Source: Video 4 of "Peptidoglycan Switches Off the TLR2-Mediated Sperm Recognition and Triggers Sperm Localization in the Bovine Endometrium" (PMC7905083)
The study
The authors use cultured bovine endometrial epithelial cells and pieces of intact bovine endometrium (explants) to test whether traces of bacterial peptidoglycan (PGN), a TLR2 ligand, affect how the uterine lining and sperm interact.

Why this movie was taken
It is the antibody condition of a set that also films sperm on explants without PGN and with PGN or a synthetic TLR2 ligand. An explant from a pre-ovulatory uterus was treated with a neutralizing antibody against the adhesion molecule CD44 (1:500, 3 h), washed, exposed to PGN (10 pg/ml, 3 h), then given frozen-thawed, washed bull sperm (5 million). Sperm were pre-stained with JC-1, a mitochondrial dye that lights up their midpieces (red). Single panel, epifluorescence, red filter; focus was adjusted during recording. The figure showing this experiment gives 200× magnification. The caption says filming was at 5 min and again at 30 min after sperm addition; which one this file shows, the frame interval and the scale are not given. No structures are labelled in the frames.

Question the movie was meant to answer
Where are the sperm on the antibody- and PGN-treated explant, and how do they move, if at all?

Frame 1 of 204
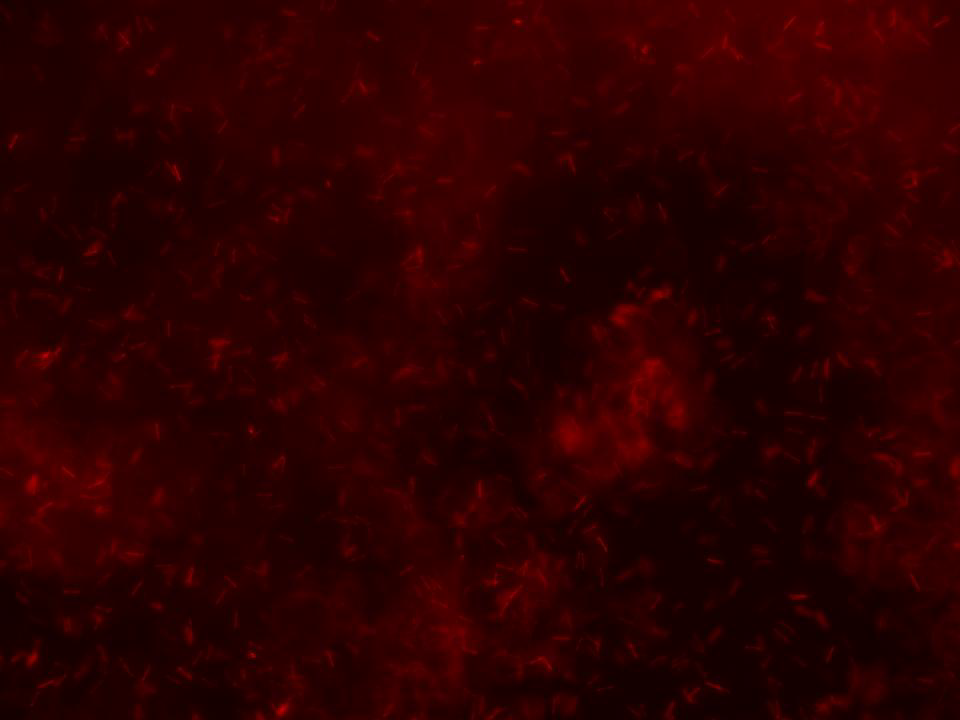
Bull sperm lie on the mucosal surface of a bovine endometrial explant, and JC-1 makes only their midpieces visible. The midpiece is the mitochondrial sheath behind the head; red JC-1 emission generally indicates polarised mitochondria, so these cells are probably energised, though that does not prove they are swimming. Heads, flagella and epithelium are unlabelled, so head attachment must be inferred from later movement.

In the cow, sperm cross a folded epithelium pitted with gland openings. Other work shows that some enter these glands, and that sperm contact triggers TLR2-dependent inflammation, which helps clear sperm. CD44 is a hyaluronan receptor that could help hold sperm to epithelium. PGN can engage TLR2 beforehand; blocking CD44 first tests whether any PGN effect on sperm attachment or movement needs this adhesion molecule.

At this moment, hundreds of midpieces are scattered across the tissue in mixed orientations, with no common heading. Many are blurred, as expected for sperm at different depths on uneven mucosa. The hazy bright patch right of centre could be crowded sperm out of focus, perhaps in a gland or fold, or tissue fluorescence. Some midpieces appear as parallel pairs, possibly moving sperm caught twice by frame blending, or simply neighbours. One frame cannot separate swimming from bound cells.

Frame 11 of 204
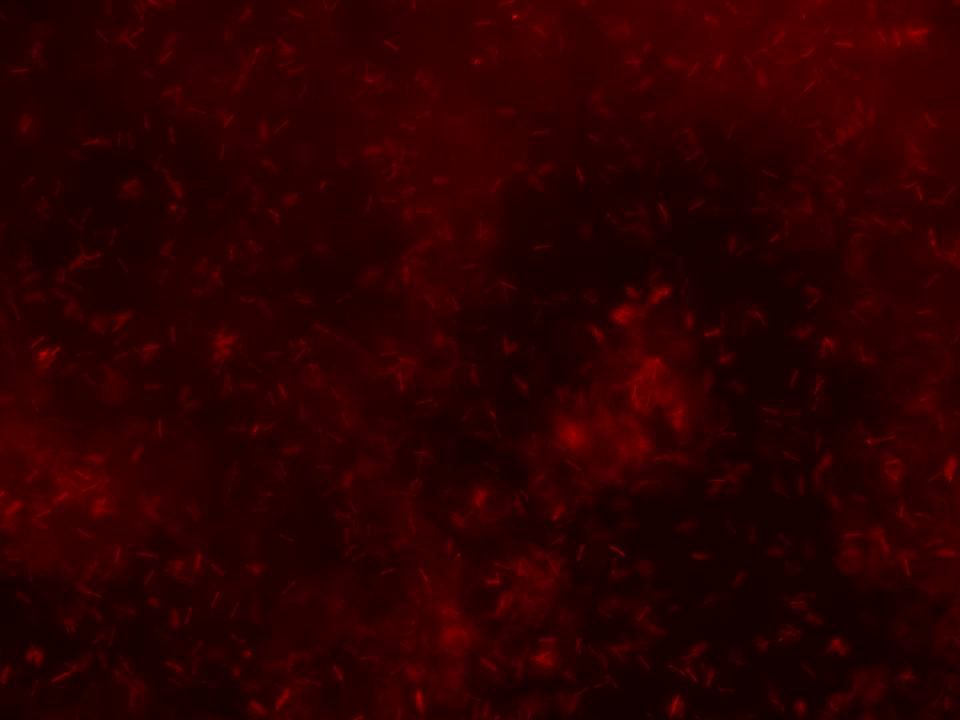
Nearly all sperm prove to be moving, but slowly; only a minority stay in place. Most midpieces shift so little from one frame to the next that they can be followed. Over these ten frames about half of those followed move less than half a midpiece length and about a fifth move more than a whole one, with no separate fast class. The pattern therefore changes by many small displacements, not by cells darting in and out. The tissue pattern stays fixed and the headings are mixed, so neither explant drift nor a current explains this; the sperm are probably propelling themselves, as JC-1-bright, energised cells could. Without a frame interval, speed cannot be given. Weak thrust after freezing or drag from mucus and epithelium could both slow them.

About three in ten barely shift, including some in the dark area beside the bright patch, though even there midpieces edge along while tilting. V-shaped and crossed signals may be one beating midpiece caught at its extremes, or two overlapping sperm.

The hazy patch keeps its outline and inner texture, which favours tissue fluorescence or a stationary sperm crowd. Gland entry is not shown, and CD44's role needs comparison with the other conditions.

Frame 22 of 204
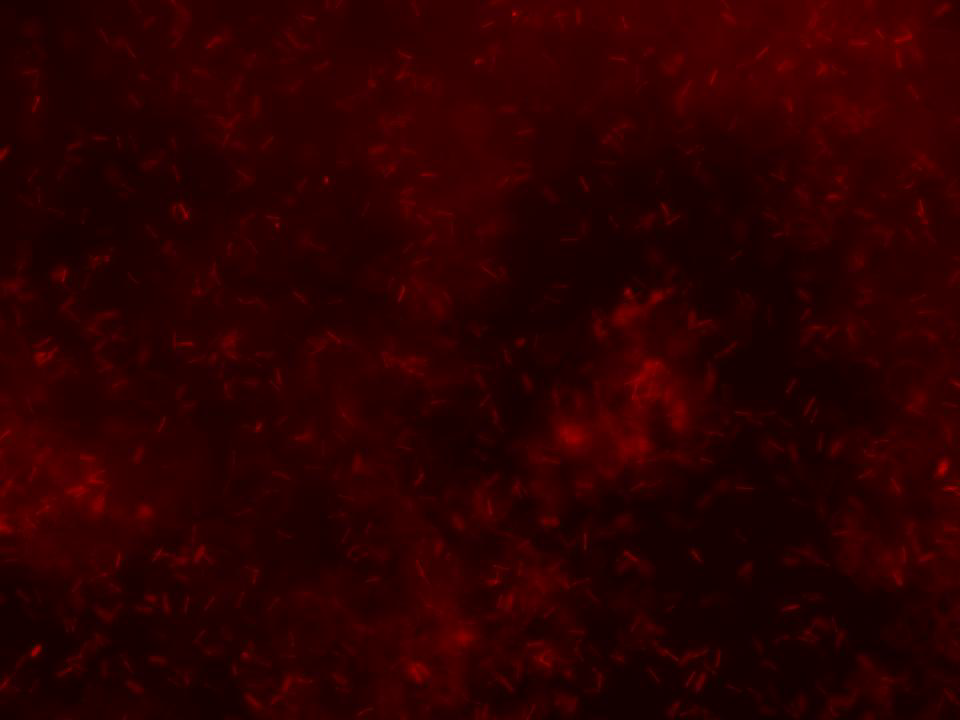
The sperm population keeps working slowly across the mucosa, with only a few cells nearly stationary. About half of the midpieces that can be followed again move less than half a midpiece length over this interval, in mixed directions, while the fixed tissue pattern rules out explant drift.

Two midpieces in the dark area below the hazy patch show how easily slow progress can look like attachment. Both change tilt and one at times appears doubled or V-shaped. That one also advances by about a midpiece length to the right, so it is not anchored, while the other shifts by only about a quarter of a length. Rocking combined with creeping favours live sperm beating against drag over dead cells lying on the surface. A weak tether, mucus or a crevice could hold the slower one, and unlabelled heads leave any contact point unseen.

The hazy patch does not gain sperm, and cells nearby do not gather there. There is no sign of growing attachment or gland entry; whether CD44 blockade explains that cannot be judged from this condition alone.

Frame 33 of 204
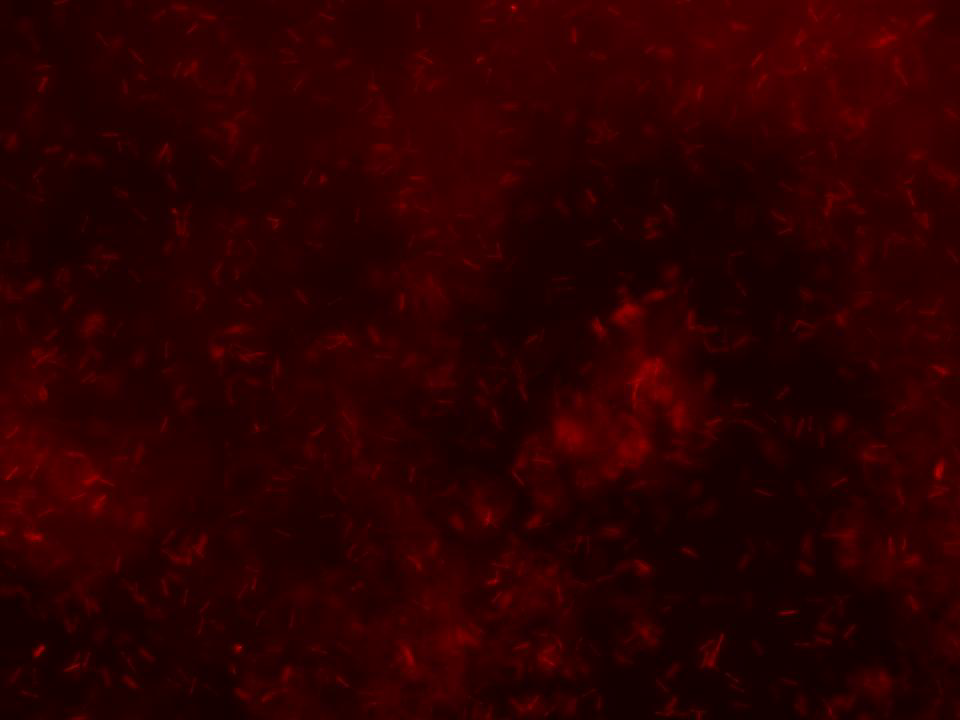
Slow sperm movement continues over the whole mucosa, and cells that look anchored are often only slower than their neighbours. In the dark area below the patch, the rocking midpiece seen before edges on by somewhat less than its own length, while the one beside it shifts by about a quarter of a length. A third, lower down, opens into two parallel lines and closes again as it slips slightly toward the hazy patch; one midpiece caught at both ends of its beat would do this, so the cell is probably alive.

Higher in the dark area, another sperm creeps by about one midpiece length along its own axis, away from the patch. Since neighbours move in different directions, weak thrust against a resisting surface explains them better than a current.

About a third of the sperm that can be followed shift less than a quarter of a midpiece length. Some may be tethered to epithelium, mucus or a crevice, and some may be immotile. If any are bound after anti-CD44, that contact does not need CD44, unless the block was incomplete.

Midpiece-sized streaks persist inside the hazy patch, so it may contain lodged sperm, but its outline does not grow.

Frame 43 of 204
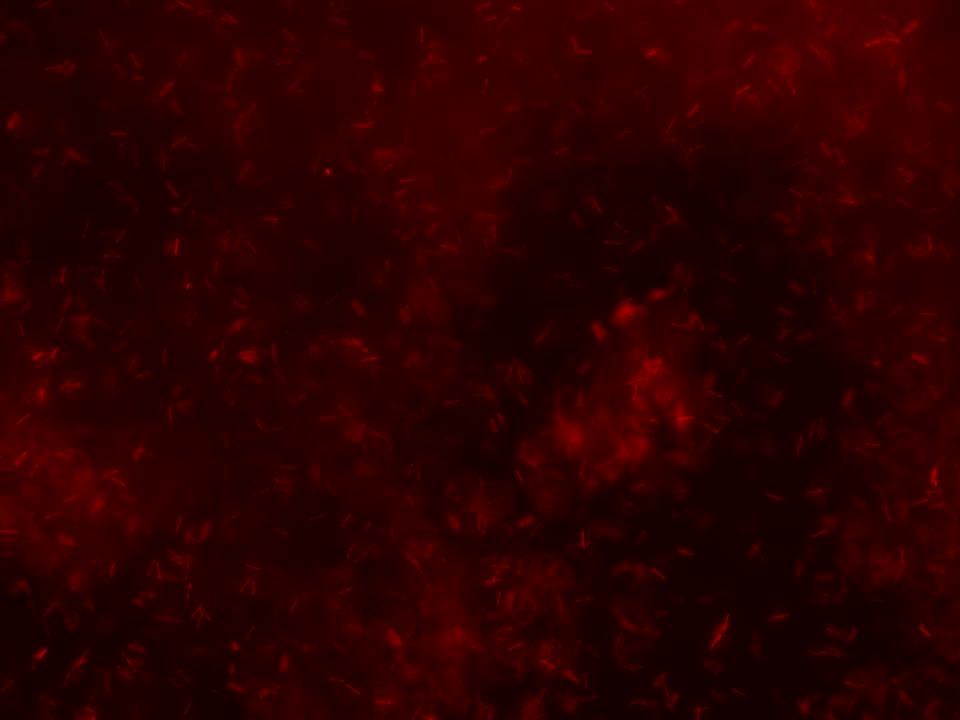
Sperm keep working slowly against the surface, and several apparent tethers yield a little. In the lower dark area, the forked pair of midpieces closes into a single slanted streak and at the same time edges upward by about half a midpiece length, so it is slowed rather than fixed. A bright midpiece near the tissue's right margin changes tilt and moves only a fraction of its length, consistent with a tethered or strongly slowed live sperm.

A row of near-parallel midpieces to the right of the patch persists with little displacement. Close neighbours, or one or two sperm beating between two positions, would both produce it.

Another midpiece in the dark area barely changes place or angle, so it may be immotile. The slow creeper higher up continues away from the patch by less than a midpiece length, consistent with surface drag or weak thrust.

Elsewhere the same gradual displacement goes on in all directions. The hazy patch keeps its outline with no visible net recruitment, so local retention looks steady over this interval.

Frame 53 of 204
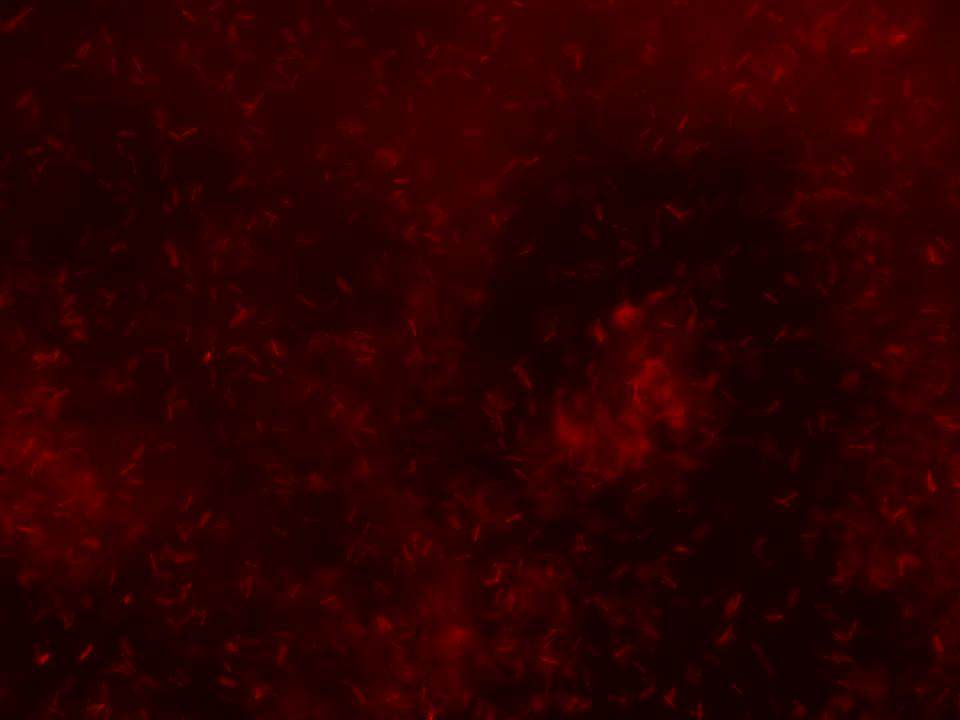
Slow sperm keep edging along while a few hold their sites. The midpiece near the tissue's right margin moves only about a quarter of its length as it tilts, and a V-shaped signal in the dark area opens and closes almost in place. Both fit live sperm whose flagella beat against a weak tether or drag, while one short midpiece nearby barely moves or turns and may be immotile.

The long bright streak lower in the dark area first edges upward, then separates into two short midpieces lying nearly end to end. It was therefore probably two neighbouring sperm rather than one; a shared crevice or mucus strand could align them, although chance overlap is possible.

Higher up, one sperm moves slowly leftward toward another until their midpieces form a fork. This could be brief contact or crossing at different depths, not proof of binding.

The hazy patch does not grow and its number of midpiece-sized signals stays level, so net recruitment remains undetected.

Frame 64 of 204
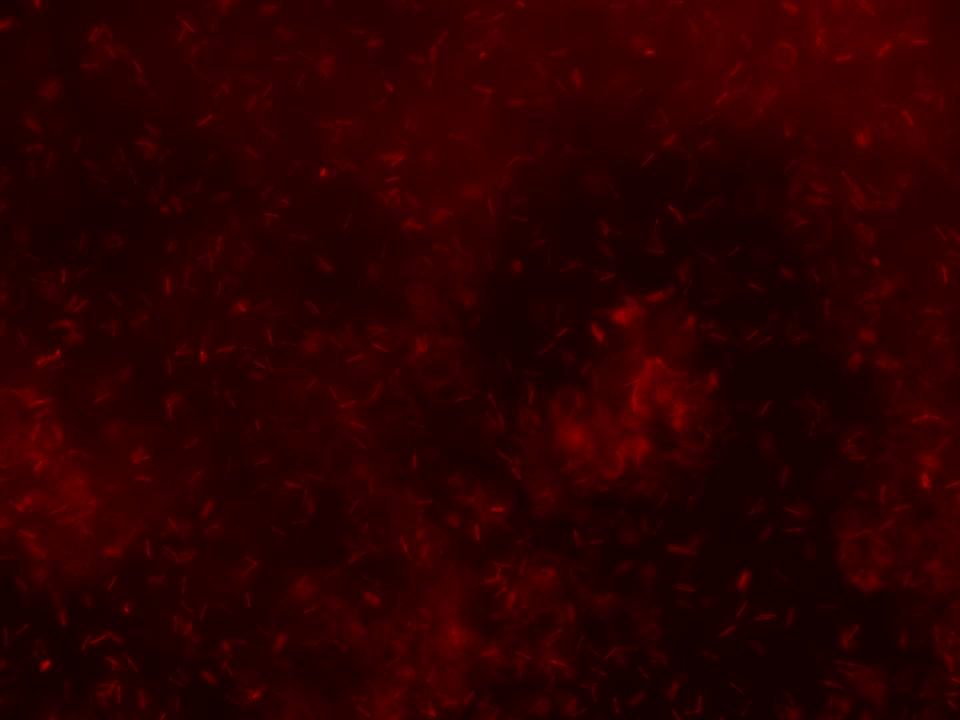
Sperm continue to creep in mixed directions, and one close pair comes apart. The fork in the dark area flattens into a shallow V, then resolves into two midpieces with a gap between them. This is probably the fork that formed earlier, so it favours brief contact or crossing between two sperm over lasting attachment to each other.

Lower in the dark area, a thick, bright midpiece advances steadily by slightly more than its own length, roughly along its axis toward the upper right. A weak swimmer, or one dragging on epithelium or mucus, could move this way; such progress is typical of the faster cells in this slow population.

The midpiece near the right margin shifts by only about a quarter of its length. A rounded hazy area nearby gains a crisper edge, more likely tissue relief coming into focus than sperm gathering. Net recruitment and gland entry remain undetected.

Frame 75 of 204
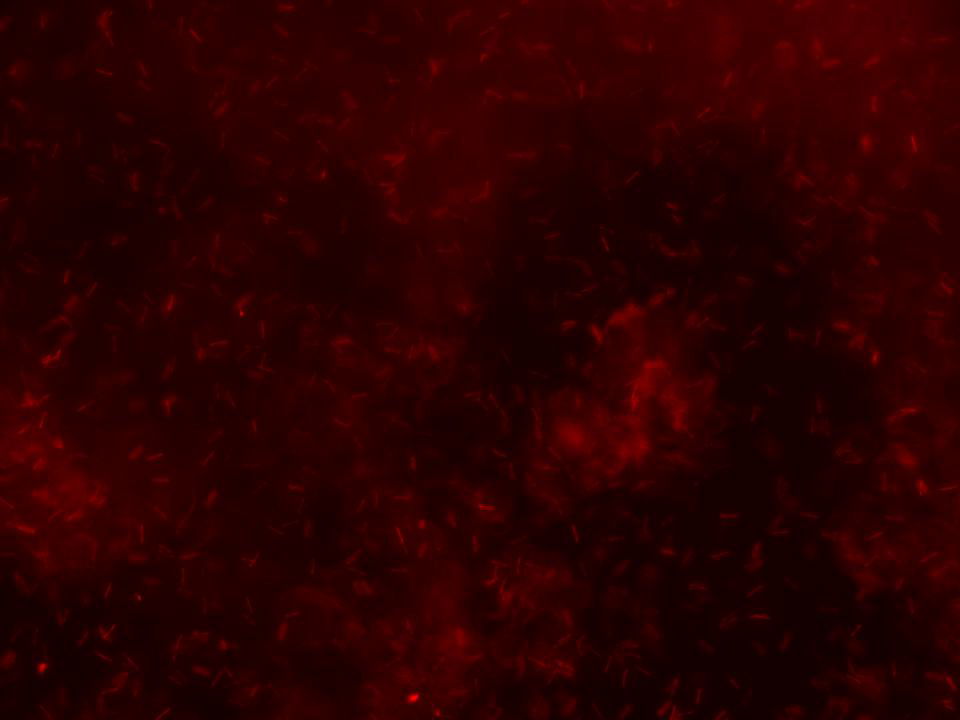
The sperm population shows no net shift, and its movement forms a continuum from cells that barely move to cells that advance one or two midpiece lengths. In the dark area, the thick midpiece seen creeping earlier keeps advancing upward by about one and a half lengths, narrowing, then forking as it goes. It is probably still beating and rolling while drag against mucus or epithelium limits it, although a second sperm crossing it could make the fork. Above it, another sperm creeps steadily leftward by about two lengths, away from its neighbour, so slow cells share no direction, which argues against a local current carrying them.

The midpiece near the right margin shifts by about half its length, so it is creeping rather than firmly anchored. A blurred V-shaped signal higher up changes shape with little displacement, as a loosely tethered sperm or two neighbours could.

The rounded area's edge softens again, favouring focus on tissue relief. The hazy patch still recruits no visible excess of sperm.

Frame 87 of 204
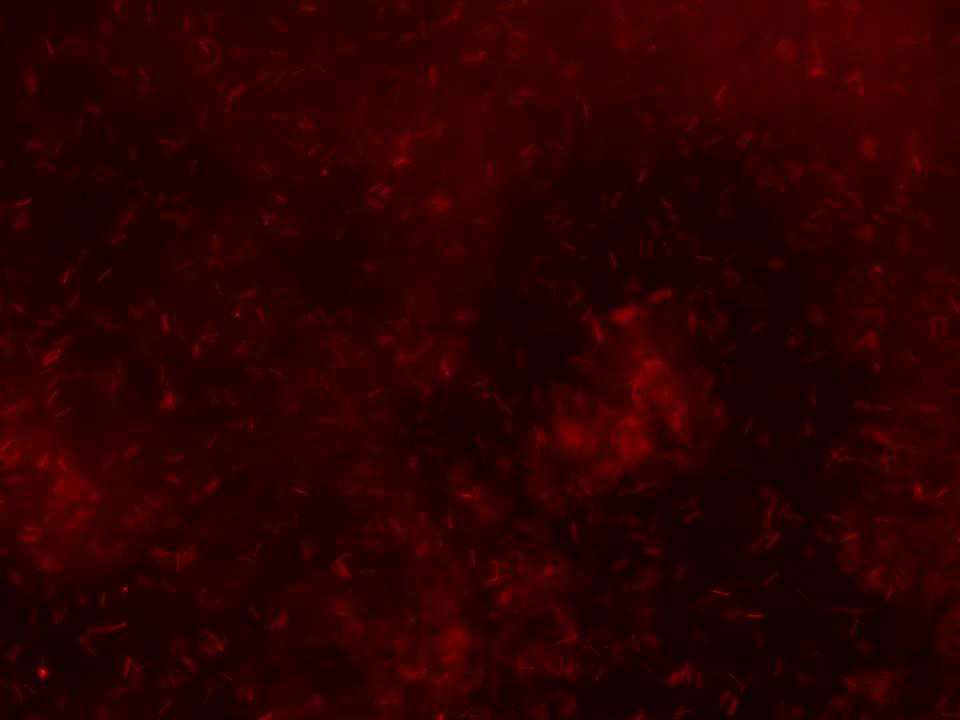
Slow sperm come to lie close together at two places in and beside the dark area, while the rest keep creeping in mixed directions. The slow midpiece in the lower dark area continues upward, first stepwise and then faster, until it lies beside a second midpiece that appeared ahead of it and has hardly moved since. Both may be slowed by the same mucus or surface feature, but crossing at different depths could look the same, and binding to each other is not shown.

Toward the right edge of the dark area, a midpiece signal settles at one site, changes tilt and becomes crossed, as a beating, newly slowed sperm or two overlapping cells would.

Several thick midpiece-like streaks along the upper rim of the hazy patch keep their places, which fits lodged sperm or fixed tissue fluorescence. The patch still does not grow, so these local encounters do not amount to visible net recruitment or gland entry.

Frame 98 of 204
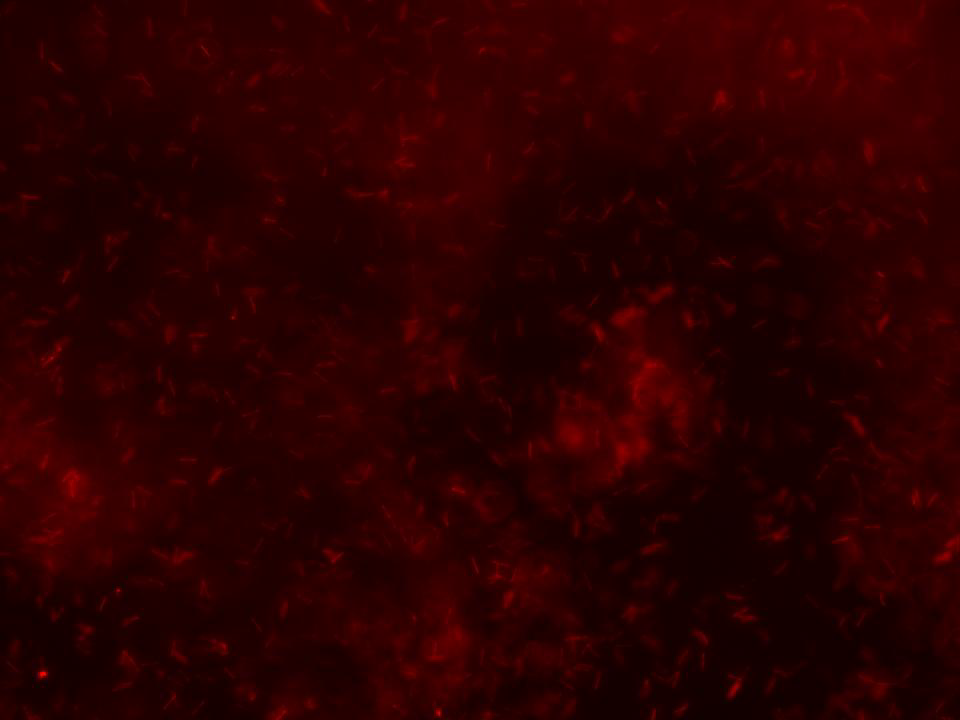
Slow sperm keep beating and edging along, and two that might seem newly held are still moving. The small midpiece cluster in the dark area, probably including the pair that met there earlier, stays near its site while individual midpieces change tilt and brightness. This supports slowing by a shared patch of epithelium, mucus or crevice, though sperm-to-sperm contact remains possible.

Near the right margin, a bright midpiece comes into view early in the interval and then keeps edging inward instead of stopping. Farther up, another bright midpiece advances toward the hazy patch by nearly two lengths and swings steeper near the end. The long-followed midpiece between them moves by less than half its length while it tilts. Lower in the dark area, two separate midpieces slowly draw close, one tilting as they do, more like slow drag than open swimming.

The crossed signal at the dark area's right edge loses its clear form, which favours overlap or a brief hold over lasting attachment. The hazy patch does not grow, so no net recruitment is visible.

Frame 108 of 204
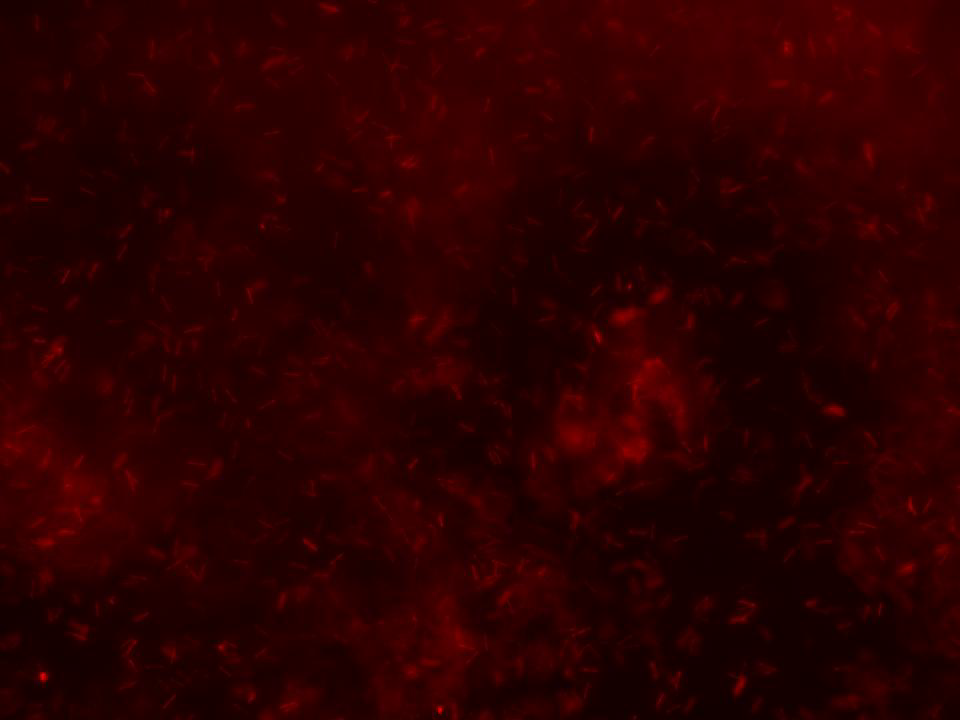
Slow, surface-limited movement continues with no sign that the balance is shifting. At the right side of the dark area, a bright midpiece creeps toward the hazy patch by about one and a half lengths, roughly along its axis at first. A second midpiece travelling just above it closes in and meets it. The two briefly make a fork, then a short, thick signal, so the change of shape comes mainly from two sperm overlapping rather than one rolling.

Near the right margin, another bright signal separates into two, and one midpiece works leftward by more than its own length. This was probably two neighbouring sperm, not a single cell.

The V-shaped signal nearby also consists of two midpieces side by side, which draw slightly closer while both edge downward by less than half a length. Beating against drag would fit; a fixed contact is not needed. The small cluster lower in the dark area changes shape near its site.

Elsewhere sperm keep creeping in mixed directions, and the hazy patch does not grow, so neither net recruitment nor gland entry is detected.

